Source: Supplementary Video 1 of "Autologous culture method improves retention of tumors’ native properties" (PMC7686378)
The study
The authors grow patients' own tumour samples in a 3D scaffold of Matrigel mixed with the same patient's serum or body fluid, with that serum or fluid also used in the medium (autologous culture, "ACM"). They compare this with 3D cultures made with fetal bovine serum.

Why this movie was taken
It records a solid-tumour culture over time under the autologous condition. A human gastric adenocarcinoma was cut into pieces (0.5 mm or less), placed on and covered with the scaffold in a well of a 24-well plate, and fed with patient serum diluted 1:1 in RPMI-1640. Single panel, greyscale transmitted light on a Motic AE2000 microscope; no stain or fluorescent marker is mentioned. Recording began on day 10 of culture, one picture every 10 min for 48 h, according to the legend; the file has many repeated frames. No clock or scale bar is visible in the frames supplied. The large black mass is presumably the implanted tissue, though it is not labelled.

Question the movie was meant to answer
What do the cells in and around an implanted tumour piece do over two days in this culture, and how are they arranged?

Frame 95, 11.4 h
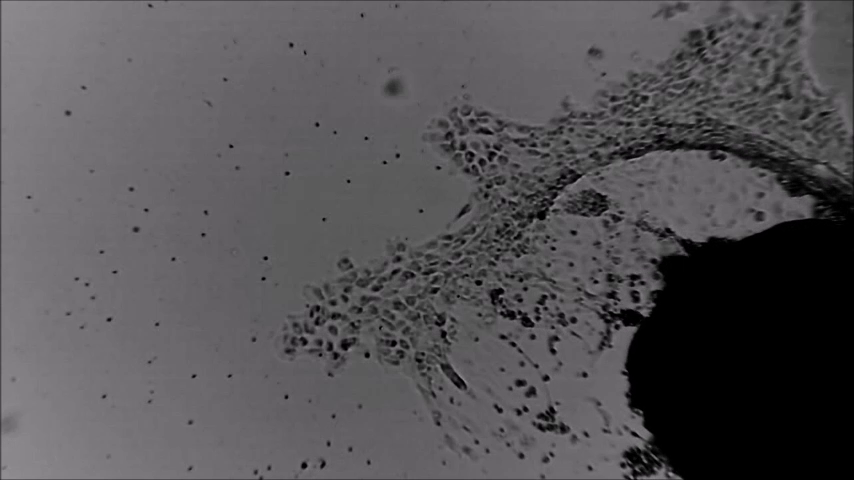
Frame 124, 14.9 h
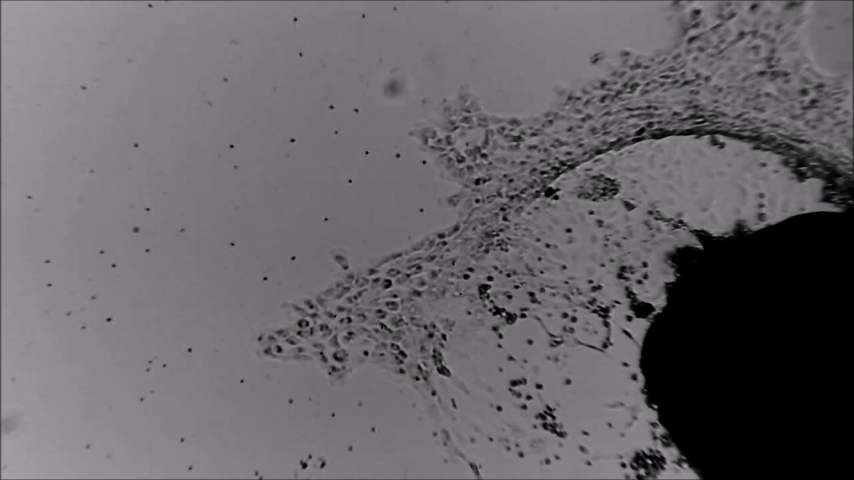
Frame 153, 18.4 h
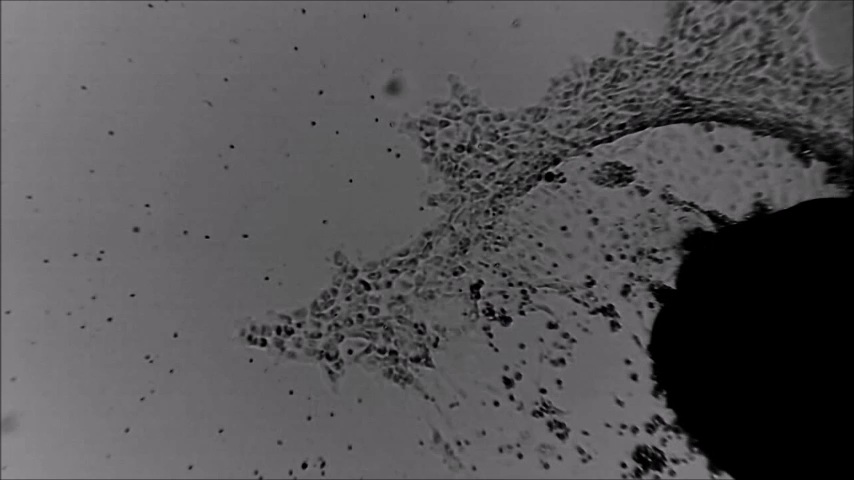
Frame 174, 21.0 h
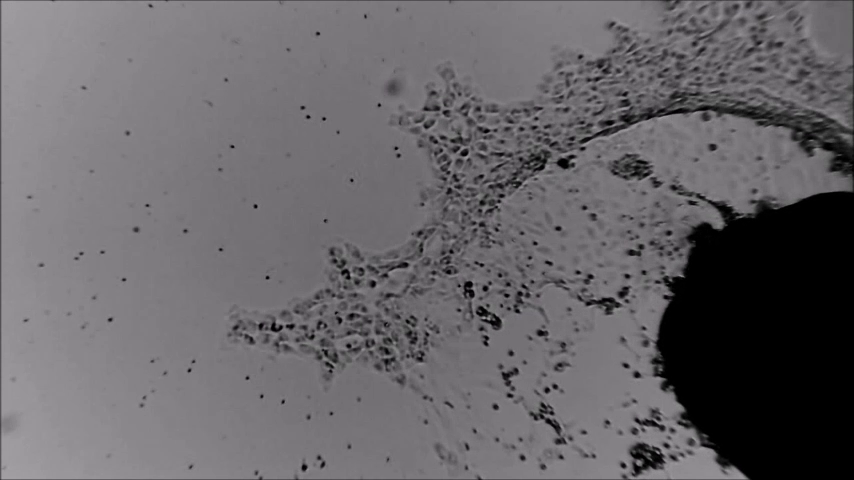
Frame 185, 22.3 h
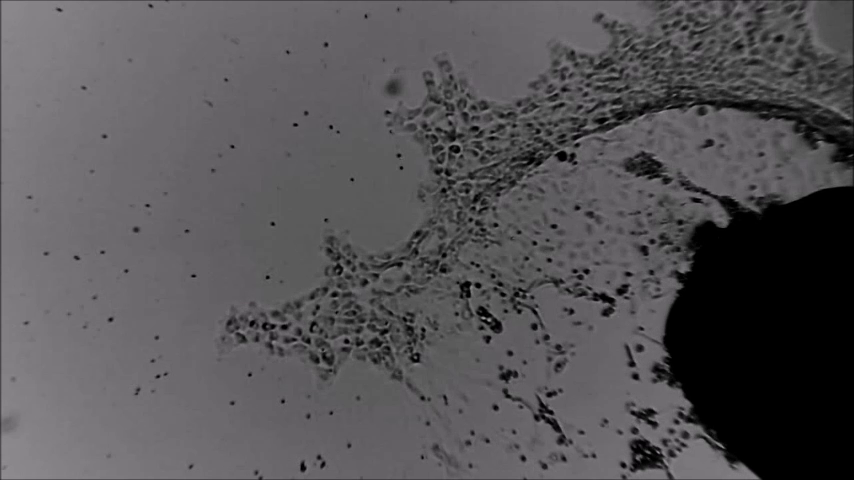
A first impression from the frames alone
Lower clump stays put while the explant pulls away, arguing against bulk matrix flow. Seen: a dark clump that lies almost against the explant at about 10 h keeps its position to within about one to two cell diameters for the rest of the movie, while the explant recedes many cell diameters. A second beaded cluster nearby moves little from about 28 h. More round bodies become visible in the ground the explant vacates. Inference: the substrate holding these clumps does not flow with the explant, so the explant slides, peels or lifts off, leaving a trail of cells. The notes called yielding matrix a possible contributor; this weakens it locally, if the clumps share the explant's attachment layer.

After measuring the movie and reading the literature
Tumour piece retreats; left-behind clump mostly stays
Over two days a tumour piece draws back and leaves a clump that stays put for about 26 hours, but most nearby bodies move in mixed directions, so the clump cannot show whether the gel deforms.

What speaks against the idea comes first. The first reader used one still clump to argue that the ground does not flow with the retreating tumour piece. But most trackable bodies in the vacated ground are not still: 6 of 24 stay within 5 px over frames 232-311, and 8 of 30 over frames 311-390. Close to the tumour piece only 1 of 11 and 1 of 10 stay. They move in mixed directions, as cells do. The tests that would separate the layers (z-stacks, beads at known depths, a second explant) cannot be run on this movie.

What is seen: the tumour piece's near edge retreats 180 px at one height and 83 px at another between frames 120 and 390. A dark clump emerges from its edge at frames 60-90 and stays within about ±8 px until about frame 311, roughly 26 h. It then shifts some 30 px, two to three cell widths, away from the piece, reshaping throughout. The second cluster shifts about 20-35 px the other way. This is not stage drift: after a small early shift the stillest far specks move only 1-3 px, and the large stage jump comes later, at frame 393.

A modest claim survives. One clump of one, one pale speck, and the near-zero median displacement of the tracked bodies indicate that the ground as a whole is not carried along, so the edge moves relative to at least one still layer. Whether it slides, peels, lifts, shrinks or turns is untested, since its far side is out of view.

'No matrix flow' does not survive. Left of the cell sheet, 7 of 12 specks move more than 4 px, all to the sheet side, while 5 do not. Overlapping layers, some firm and some yielding, are the simplest inference, but drifting debris is not excluded and the trend with distance is not significant (p=0.11). A still clump speaks only for its own layer, which is the condition the reader said would undo the argument.

The paper describes cells leaving the tissue with spindle cells following and calls the expansion radial; the text, figures and supplements opened, including the gastric panels of Figs 1 and 2, do not mention the piece moving. The second movie has no explant. Uneven matrix pulling toward cell masses and whole-piece contraction of patient explants are already reported. What is left is one case, of low interest without depth information.

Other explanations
(a) The clump and bodies are live cells moving independently, not ground markers. For: mixed directions in 18 of 24 and 22 of 30 tracked bodies, clump reshaping, spindle cells joining clumps. Against: 26 h of stillness of the clump. About 65% as a contributor; compatible with the best explanation. Cell identity and viability are untested.
(b) Soft gel is pulled by the advancing sheet while the clump and still specks sit on another layer. For: 7 of 12 clear-field specks moved, all to +x. Against: 5 of 12 did not move; the trend with distance from the sheet is not significant (Spearman -0.48, p=0.11, n=12); several tracks weak (NCC 0.60-0.70); some specks may be drifting debris. About 45% as a contributor.
(c) The explant shrinks, rounds up or rotates instead of translating. For: recession differs with height (83 v 180 px). Against: edge features move together up and right (saturated, weak). The far side is never seen. About 30% as the main cause.
(d) Stage drift or repeated frames: rejected before frame 393, since the stillest far specks move only 1-3 px after the early shift.

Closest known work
Nearest opened: PMC13768457 (passages): MDA-MB-231 spheroids in basement-membrane extract; tracked matrix landmarks move toward the spheroid, with some regions still while others move. Same: uneven landmark motion toward a cell mass. Differs: cell line, identified ECM landmarks, z-stacks, 29 spheroids per condition, no departing tumour piece.
PMC11078555 (passages opened): patient tumour explants and spheroids on collagen; brightfield PIV of matrix displacement, cell escape, one explant contracting as a whole. Same: patient explants, escape, matrix pulled. Differs: collagen; the passages read report no explant leaving clumps behind.
PMC4499882 (abstract only): cohorts pull on collagen. PMC11069407 (abstract only): far-field matrix contraction toward spheroids.
Left as new: only that one gastric explant's near edge receded and left a clump that stayed for about 26 h. No paper describing that was found in eight searches.

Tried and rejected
Phase correlation of the left field gave a spurious -34 px drift because the advancing tongue entered the window; replaced by single-speck tracks. The first flow script returned nothing. The first clump tracker failed with NaN and was replaced. The dense flow map's last interval ran out of time (n=1), and its lower-right medians include saturated explant points, so those numbers are not used. Track C hopped between objects and is not used; track A stays until f278 then may have hopped. Track E is offset a few px from the body. Speck drift versus distance: not significant (p=0.11). The search for general stillness of bodies in the vacated ground came out against it: 6 of 24 and 8 of 30 still.

